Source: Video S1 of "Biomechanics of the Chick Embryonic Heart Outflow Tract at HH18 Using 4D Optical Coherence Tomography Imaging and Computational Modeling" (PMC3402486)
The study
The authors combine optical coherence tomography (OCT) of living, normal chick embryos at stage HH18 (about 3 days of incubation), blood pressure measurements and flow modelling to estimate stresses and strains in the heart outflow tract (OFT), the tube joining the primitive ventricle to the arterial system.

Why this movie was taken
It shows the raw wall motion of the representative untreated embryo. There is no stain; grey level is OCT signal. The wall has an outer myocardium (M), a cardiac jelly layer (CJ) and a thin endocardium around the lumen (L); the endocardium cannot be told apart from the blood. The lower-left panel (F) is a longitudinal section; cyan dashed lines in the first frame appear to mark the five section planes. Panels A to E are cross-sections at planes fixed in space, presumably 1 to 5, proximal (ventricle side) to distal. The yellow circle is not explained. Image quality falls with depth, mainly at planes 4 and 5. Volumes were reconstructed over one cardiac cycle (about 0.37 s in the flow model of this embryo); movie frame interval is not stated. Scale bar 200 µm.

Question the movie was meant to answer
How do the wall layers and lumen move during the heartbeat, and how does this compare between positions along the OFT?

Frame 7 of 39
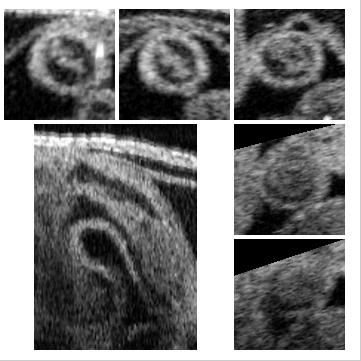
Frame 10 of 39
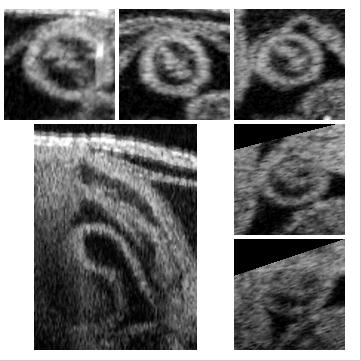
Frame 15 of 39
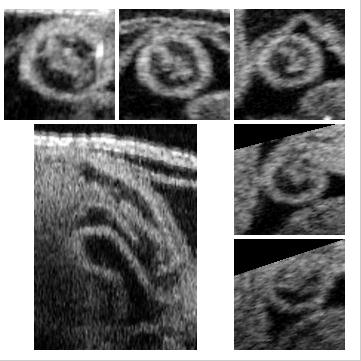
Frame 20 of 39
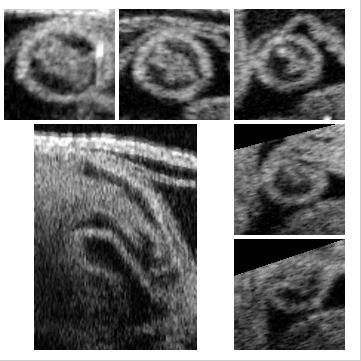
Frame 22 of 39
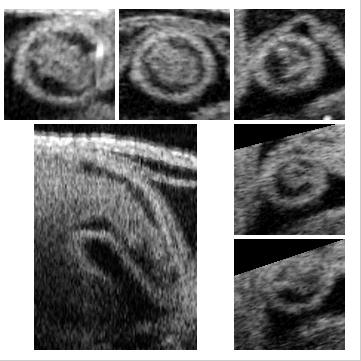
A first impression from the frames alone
The proximal ring widens before its lumen fills, so opening does not retrace closing. In frames 8-16 A's myocardial ring widens clearly, but thick jelly persists and the lumen is an irregular, off-centre mass. In frames 32-33 a ring of similar or smaller size encloses a much broader lumen with thinner jelly. The jelly profile in this plane therefore seems to differ between opening and closing at similar ring size. If jelly is nearly incompressible (established expectation), a wider ring with thick pads implies that jelly moved in along the tube, that thicker-jelly tissue slid into the plane, or that the relaxing wall recoiled outward before blood arrived. Recoil could even create brief suction. The last two explanations are inference.

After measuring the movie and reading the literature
Cushion jelly is thicker on opening than closing
In one beat of one chick embryo, a fixed slice of the heart outlet near the ventricle shows slightly more cushion jelly while the tube opens than while it closes; the paper already plots and discusses this, and the cause, perhaps the tube sliding lengthwise through the slice, is not settled here.

The outflow tract of the day-3 chick heart is a muscle tube lined with soft jelly that forms two cushions. The reader saw that, in the fixed slice nearest the ventricle, the muscle ring widens while thick jelly persists, and that closing looks different at a similar ring size. The evidence is one reconstructed beat of one embryo, and the test that would settle the cause, a plane following the tissue, cannot be run on it.

I traced the inner edge of the muscle in every frame and measured the lumen with five rules. Two parts of the observation fail. The lumen does fill as the ring widens: it takes 78-99% of the ring's gain in frames 7-16 under all five rules, though about half in the paper's curves. And the frames compared were not matched, because the ring is larger in frames 32-33 than in frames 8-16.

The core survives weakly. At equal ring size, jelly is greater on opening in 21 of 25 comparisons (five rules on five closing frames), but beyond twice the frame scatter in only 7. One rule nearly removes the effect. The authors' curve shows it more clearly: about 0.052 against 0.041 mm2 at ring area 0.09 (by eye).

My preferred explanation is geometry, at about 55%. The slice is fixed while the heart slides through it. The bend between ventricle and outflow tract lies 36-71 µm nearer the ventricle in all five closing frames compared, so the slice should cut more distal tissue, where jelly is sparser. I infer that this would remove about 0.008 mm2 of the plotted 0.011. One result goes against a simple version: within closing, jelly does not rise as the bend returns (r from -0.91 to +0.25), although ring size changes too. Jelly flow along the tube and segmentation error remain live. Nothing here supports suction, but local pressure was not measured.

All this is already in the source. The text says jelly area peaks as the contracted wall starts to expand and is least during contraction. The Discussion says the early increase prolongs closure, names longitudinal jelly motion and stretch as causes, and judges that stretch could explain most or all of the change within 10-20% error. Elastic reopening and suction by jelly is an old proposal, reviewed in PMC6463132.

One small point is left. The bend barely moves until the ring has made 88% of its rise, then stays displaced through most of closing, whereas the authors call stretch 'approximately in phase'. That lag is seen in one beat; its link to the jelly is untested.

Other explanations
(1) Jelly moving along the tube relative to the muscle, driven by pressure and shear: about 20%. Proposed by the authors. For: the closing-phase correlations do not follow the bend. Untested: no markers in the jelly.

(2) Segmentation or brightness artefact as the main source of my loop: about 20%. For: only 7 of 25 comparisons exceed 2 SD, one rule nearly removes the loop, and the paper's own area error is 10-20%. Against: the paper's separate segmentation shows the same sign more clearly.

(3) Wall recoil before blood arrives, with suction: at most 5%. Against: the lumen grows with the ring, and recoil alone adds no jelly area. Pressure in Fig 7C, from other embryos with an assumed phase, has no negative dip, which is weak evidence. For: Doppler shows little flow until about t/T 0.45-0.6 while the proximal ring already widens, though the text ties flow onset to wall expansion; the lumen share is also smaller in the paper's curves. Local pressure was not measured in this embryo.

(4) Synchronisation error: stated as at most 6% of the beat; unlikely to reorder areas within one plane.

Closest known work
PMC3402486 (opened), the source and nearest paper: same embryo, plane and quantity, plotted over time and explained. Left over: only the loop drawing and the delayed bend movement, in one beat.
PMC6463132 (opened, passages): reviews Barry's 1948 and Nakamura and Manasek's proposals that elastic jelly powers reopening and suction. Same idea as the reader's recoil reading; it concerns the primary ventricular tube, and no jelly-area loop appears in the passages read.
PMC4827265 (opened, passages): normal and banded OFT with similar methods; no jelly-area loop in the passages read.
PMC6463052, PMC12407944: search results only, not opened.

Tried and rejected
Rejected: 'ring widens while the lumen does not fill' (5 of 5 rules against); f32-33 as a match for f8-16 (inner ring larger). Test against my own explanation: jelly does not follow the bend within closing. Otsu lumen visibly fails at f30; f30 was left out of the correlations. Bend edge at f27-28 differs between row bands, so medians were used. An initial 43 px scale bar was corrected to 41 px. Plane B was viewed but not segmented, because its right edge is unclear at f28-32. No tissue-following plane, jelly marker or local pressure is available.

